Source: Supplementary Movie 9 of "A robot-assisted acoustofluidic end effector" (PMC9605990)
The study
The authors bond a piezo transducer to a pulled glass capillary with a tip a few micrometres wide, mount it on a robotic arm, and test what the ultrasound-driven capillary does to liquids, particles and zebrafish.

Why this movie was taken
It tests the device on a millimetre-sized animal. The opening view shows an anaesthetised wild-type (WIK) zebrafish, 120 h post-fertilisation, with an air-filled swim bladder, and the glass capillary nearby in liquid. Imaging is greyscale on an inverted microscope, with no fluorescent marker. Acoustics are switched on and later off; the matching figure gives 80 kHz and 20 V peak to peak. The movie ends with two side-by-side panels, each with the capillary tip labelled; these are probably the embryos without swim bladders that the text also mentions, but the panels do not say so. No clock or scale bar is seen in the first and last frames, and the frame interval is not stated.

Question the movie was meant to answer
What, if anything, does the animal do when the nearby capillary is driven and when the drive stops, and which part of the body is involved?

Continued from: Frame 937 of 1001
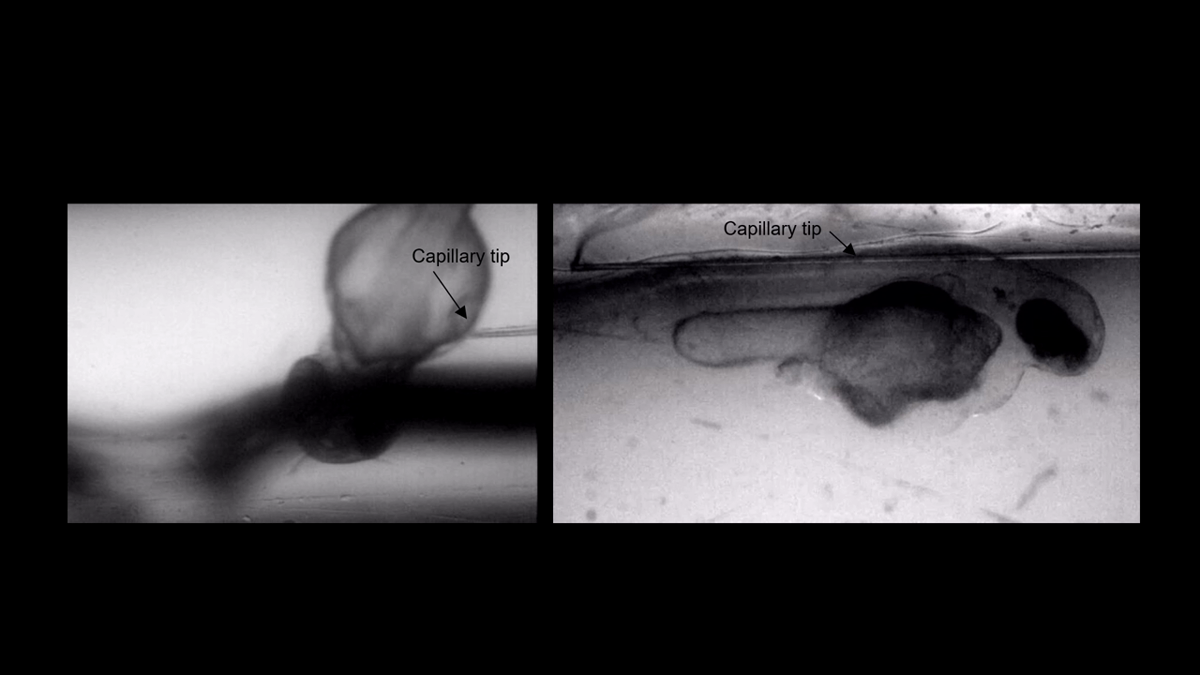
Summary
An anaesthetised five-day-old larva carries a gas-filled swim bladder, far more compressible than the tissue around it, so sound should act on it most strongly. The larva first lies still near the capillary (frame 64), then starts abruptly toward the tip shortly before frame 178. It speeds up as the gap closes, and by frame 289 it has rolled about its long axis, with its bladder beside the tip. It then rocks to and fro along its body axis by up to a quarter of a bladder length, and the rocking fades after about frame 380. The trunk never visibly beats, so passive capture is more likely than swimming. To frame 730 the larva stays there, rolling slowly and then resting. Before frame 778 it separates from the capillary, but particles shift with it, so the dish was probably moved; its trunk then rolls partly back.

The movie then cuts to two yolk-bearing embryos without visible bladder gas. Between frames 778 and 889, both approach their capillaries and roll. One panel's footage stops near frame 838 and is held as a still image, while the other embryo keeps rolling to frame 937.

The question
The movie answers this partly. The larva moves as a whole toward the capillary and stays there (frames 64, 178 and 289, then 403–730). The bladder ends beside the tip, so it is the likely point of action, as the movie's legend also says. The abrupt start and steep acceleration beside still debris favour radiation force over a broad current. However, the authors' tracer movie shows the driven tip stirring beads over hundreds of micrometres at 64.6 and 69.5 kHz, so streaming could contribute. The legend says the larva is released when the acoustics stop, but the frames carry no drive mark, and nothing looks like an active response or rebound at switch-off. The separation before frame 778 shows that the larva was not firmly stuck. The embryos' movements (778–937) prevent a clean claim that bladder gas is required; neither is shown at rest first, held, or released.

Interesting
1. The larva rolls during capture, by frame 289, and does not right itself. The force on an off-centre bladder may twist a body whose vestibular reflexes are suppressed. Moderately sure. Test by deflating the bladder, and by comparing anaesthetised with awake larvae under a logged drive.

2. The captured larva rocks repeatedly before settling (289–403), and partly rolls back once the tip is clear (739–769). The rocking may reflect a continuing acoustic or streaming push, or sway of the glass; the roll-back suggests that the hold had kept the body tilted. Low to moderate confidence. Test with faster imaging, tracer beads, and the drive and arm position logged together.

3. Embryos without visible bladder gas also approach, one tail-first until its yolk overlaps the capillary end (778–837). Yolk may feel a weak force, or local streaming may carry the body. Low confidence in either. Test with tracer beads, drive-off controls, and age-matched larvae with inflated or uninflated bladders.

4. One embryo has an irregular, indented yolk and a clear bulge beneath its head (778, 937), probably the pericardial region. This could be normal anatomy seen obliquely, deformation from handling, or mild oedema. Low confidence; the shape is already present at frame 778, so the later approach did not cause it. Test by imaging heartbeat and yolk shape before and after exposure, with unexposed siblings.

